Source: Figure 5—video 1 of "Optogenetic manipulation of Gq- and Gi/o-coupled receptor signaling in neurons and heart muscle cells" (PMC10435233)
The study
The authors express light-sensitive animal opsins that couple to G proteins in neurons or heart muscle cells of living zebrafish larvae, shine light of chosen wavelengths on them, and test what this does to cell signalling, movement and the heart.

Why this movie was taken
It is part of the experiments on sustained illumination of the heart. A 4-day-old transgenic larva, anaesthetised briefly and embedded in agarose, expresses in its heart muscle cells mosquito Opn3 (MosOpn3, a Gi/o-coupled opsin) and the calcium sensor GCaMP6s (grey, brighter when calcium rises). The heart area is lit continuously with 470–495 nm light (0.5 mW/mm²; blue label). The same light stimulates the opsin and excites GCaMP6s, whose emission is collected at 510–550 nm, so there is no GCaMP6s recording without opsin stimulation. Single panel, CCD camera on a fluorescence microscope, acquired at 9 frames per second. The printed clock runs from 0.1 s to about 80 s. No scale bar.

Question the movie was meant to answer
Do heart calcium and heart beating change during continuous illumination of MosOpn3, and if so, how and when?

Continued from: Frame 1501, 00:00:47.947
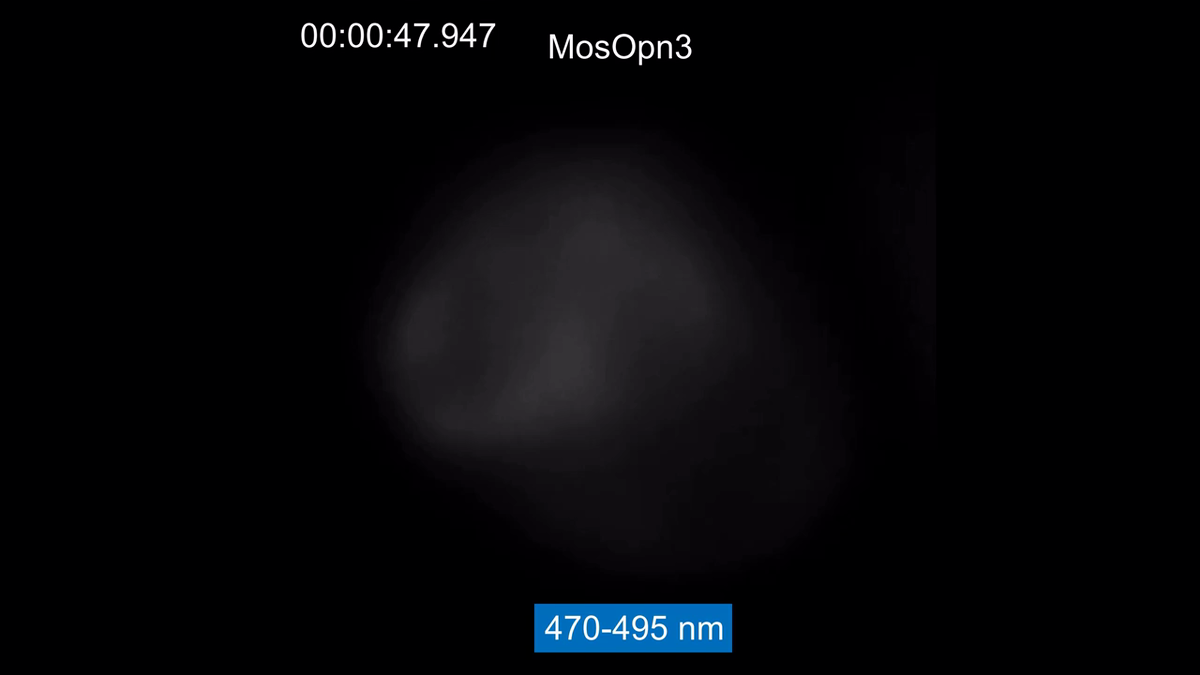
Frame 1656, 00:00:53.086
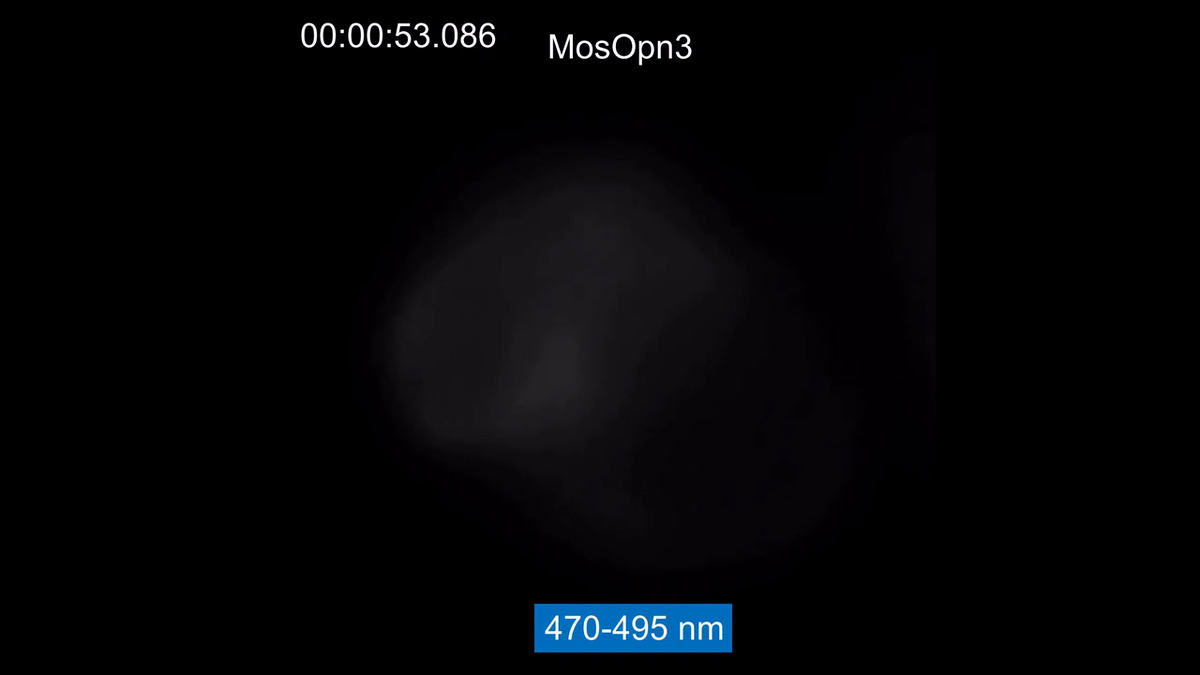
The heart muscle fires exactly once more in this interval, so its activity is recurring rather than silenced. The 47.9 s transient peaks a moment later, and GCaMP6s then falls in both chambers until 51.3 s while SERCA and sodium–calcium exchange clear calcium. At 51.4 s the compact chamber brightens abruptly, the larger one follows within about 0.2 s, and calcium is then falling without interruption through 53.1 s, so no second beat hides here.

The wait was about 3.5 s, after 4.2 s and 6.2 s before it. Three successively shorter intervals make a trend more likely: pacemaker or escape cells seem to reach threshold sooner each time, as they would if the Gi/o brake were slowly weakening. Each beat reaches about the same peak, so the change lies in timing more than in calcium entry per beat. With shorter rests, the level just before each beat also creeps up slightly, because the sensor and the cytosol have less time to empty.

The compact chamber's early lead persists, leaving the chamber labels unresolved.

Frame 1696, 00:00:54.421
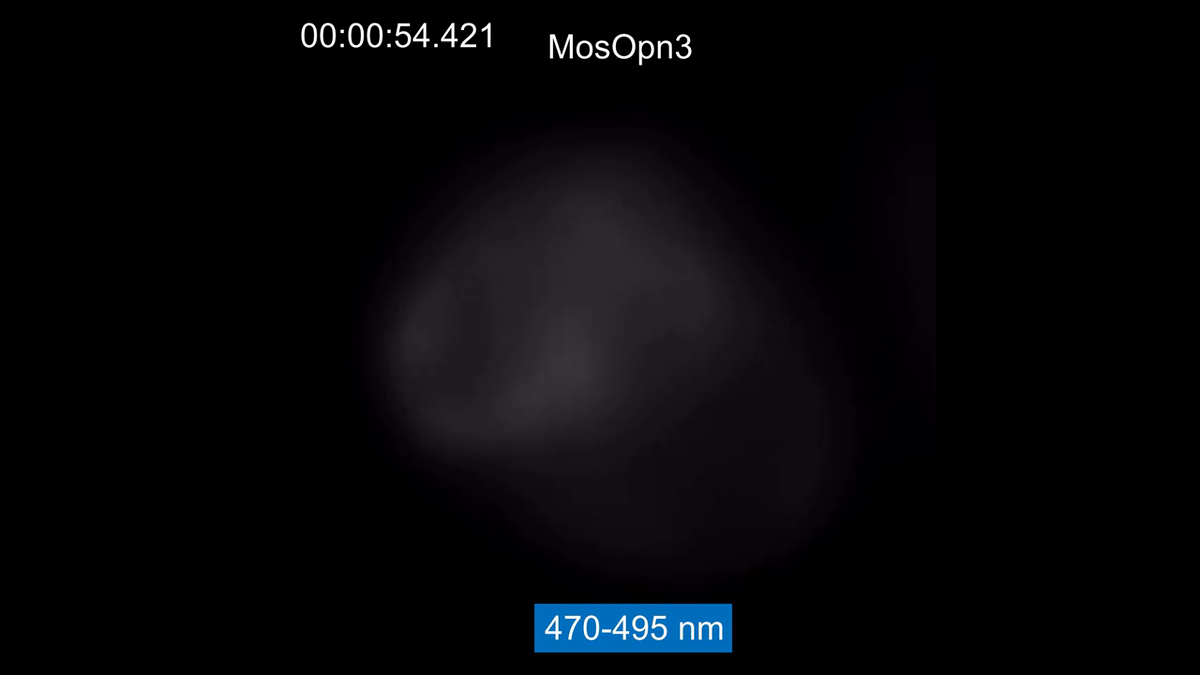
The heart muscle relaxes for a little over a second more, then fires another action potential under continuing light. GCaMP6s drifts slowly down through 54.3 s as calcium is cleared. By 54.4 s it jumps across the whole compact chamber, and its wall stands out around a darker interior, probably the blood-filled lumen. The larger chamber has risen only about halfway.

The wait since the previous beat is 3.0 s, after 3.5, 4.2 and 6.2 s. The heart is therefore in a slow rhythm that is steadily quickening, rather than firing random escapes. Pacemaker or escape cells still take seconds to reach threshold against GIRK current and low cAMP, but less time on each cycle, which supports a brake that is gradually weakening while the light stays on. The movie does not show whether the opsin, the G protein pathway or the potassium current is what weakens.

No rise is visible in the larger chamber beforehand, and the compact chamber is again ahead, leaving the origin of the beat unresolved.

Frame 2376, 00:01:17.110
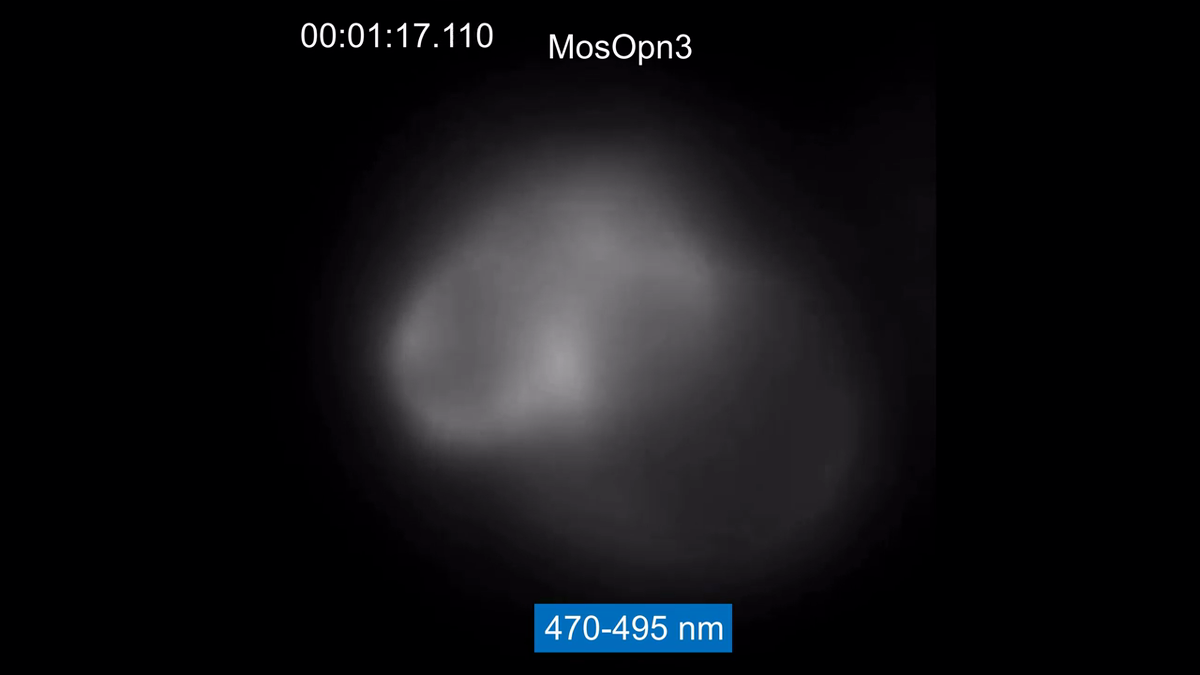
The heart escapes from the brake and returns to continuous beating, with the light still on. After 54.4 s it first keeps its slow rhythm, with single beats near 57.1, 59.8, 62.3, 64.6, 66.9 and 69.8 s: the waits shorten from about 2.7 to 2.3 s, then lengthen once to 2.8 s. Each beat still reaches nearly the same calcium peak and decays most of the way, while the level between beats creeps up. The pacemaker is simply reaching threshold sooner, in small steps.

At about 70 s the recovery speeds up. The next waits are roughly 1.2, 0.8, 0.7 and 0.5 s, and by 73 to 77 s the heart beats about twice a second. New transients now arrive before the last has cleared, so calcium sums: by 77.1 s the compact chamber signal is more than twice the peak of the isolated beats, and the larger chamber is bright throughout. Summation of the slow sensor, less time for SERCA and sodium–calcium exchange to clear the cytosol, and refilled sarcoplasmic reticulum stores could all contribute. The rise is carried by the faster beats, so it is not a lamp change.

A brake that fades slowly and then gives way within a few seconds could reflect receptor phosphorylation, arrestin binding, GIRK desensitization or a shift in the opsin's photoequilibrium. Positive feedback from returning calcium and cAMP signalling in the pacemaker could sharpen the last step. The movie cannot choose between these.

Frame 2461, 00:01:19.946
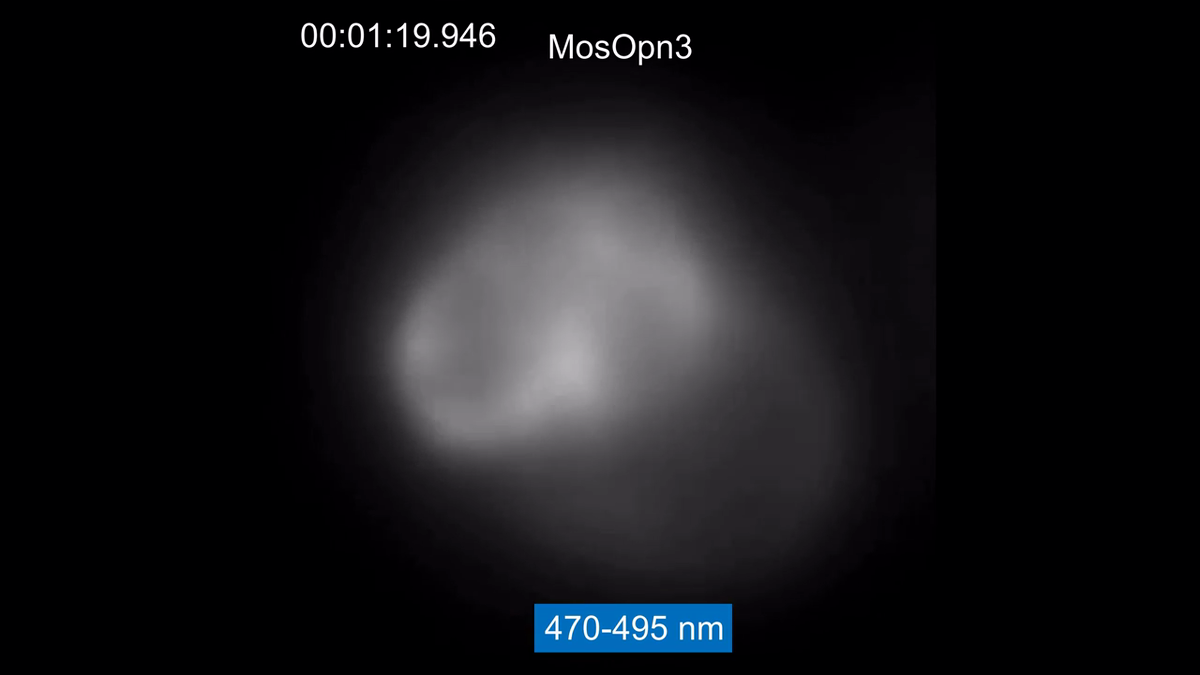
The heart now beats continuously, at a little over two beats per second, while the light stays on. Calcium peaks come about every 0.3 to 0.5 s in both chambers, each swing near a fifth of the mean level in the compact one, and the mean is now almost steady. The compact chamber's edge beside the junction draws in as its calcium rises, so excitation, calcium entry and contraction are coupled again. This rate matches the one at about 7 to 13 s, before the arrest, and is slightly below the 2.5 per second of the first seconds, so recovery of rhythm is close to complete.

The compact chamber's signal is also back in the range it had just before it stopped, and the larger chamber is brighter than it was then. Little of the sensor can therefore have bleached in between, and the lamp cannot have dimmed for good: the long dark interval was low calcium in a resting heart. The Gi/o brake has lost its hold although its stimulus never ended.

Desensitization of MosOpn3, loss of active opsin or fading GIRK signalling could explain this escape, but the movie cannot separate them. The larger chamber still seems to follow the compact one by a fraction of a beat, the same order as in the isolated beats.

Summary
The zebrafish heart beats because pacemaker cells repeatedly reach threshold. Coupled muscle cells then pass on the action potential, and calcium entry drives contraction. MosOpn3 should oppose this through Gi/o, probably by opening GIRK channels and lowering cAMP. When light reached the heart, between 0.27 and 0.43 s, GCaMP6s saturated; the mean signal then fell and levelled off by about 8 s, but the heart went on beating. The rhythm slowed from about 2.5 beats per second to 2.2 by 10 s and 1.6 in the last few seconds before the stop. The last beat peaked at 18.8 s. Calcium then dropped by half in about 0.8 s and settled to a floor, and the heart stayed still and relaxed until 37.6 s. Single full-sized beats followed, at waits of 6.2, 4.2, 3.5 and 3.0 s, then 2.7 down to 2.3 s. From about 70 s the waits collapsed to 0.5 s within 3 s, transients summed, and calcium climbed. By 77 to 80 s the heart beat a little over twice a second at about its pre-arrest calcium level, with the light still on.

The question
The movie answers yes for this heart. Under continuous light, beating slows for about 18 s, stops from 18.8 to 37.6 s with low calcium, returns as a slow, quickening rhythm from 37.6 to 70 s, and is continuous again by about 73 s. So the effect is delayed and does not last. The calcium fall at the arrest is not bleaching or a lamp change, because it begins when the beats cease and the signal later returns. The fall during the first 8 s could include bleaching. Three things remain open. There is no baseline without opsin stimulation, so the starting rate and calcium are unknown. This is one larva without an opsin-negative heart under the same light, so the movie alone cannot assign the effect to MosOpn3. GIRK current and cAMP are inferred, not measured.

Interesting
1. The arrest takes almost 19 s to develop. In another MosOpn3 larva of this study, given 1 s of 520 nm light, beating stopped within about 0.6 s, and a Gi-coupled cone opsin reached its full effect in mouse stem-cell cardiomyocytes within about 0.8 s, mostly through GIRK [PMC8721037]. MosOpn3 absorbs best near 500 nm and is bistable [PMC9441228], so 470–495 nm light may keep only part of it active, or a slower fall in cAMP may be doing the work here; lower opsin expression is also possible. I am sure of the delay in this heart and unsure of the cause. Comparing both wavelengths in the same larva, with a GIRK blocker and a cAMP sensor, would test this.

2. Escape is graded in time but not in size. Waits shorten steadily from 6.2 to 2.3 s while each isolated beat keeps the same calcium peak, and then the brake gives way within a few seconds. This suggests that inhibition acts on pacemaker timing more than on calcium entry per beat, and fades through desensitization or a shifting opsin photoequilibrium. Confidence is high for the pattern and low for the cause. Arrestin knockdown, or direct GIRK activation after escape, would help to separate them.

3. Calcium rises in the compact chamber before the larger one in the isolated beats, and the larger chamber also seems to lag in the continuous rhythms before and after the arrest. Excitation normally runs from atrium to ventricle, yet by 4 days the ventricle can pace itself [PMC4161048], and the thicker ventricle is usually brighter [PMC8771564]. Either the compact chamber is the atrium, or beats start in the ventricle. Confidence is moderate for the order in isolated beats, lower in continuous rhythm where wall motion interferes, and low for the identities. Chamber-specific reporters with fast voltage imaging would show the origin.

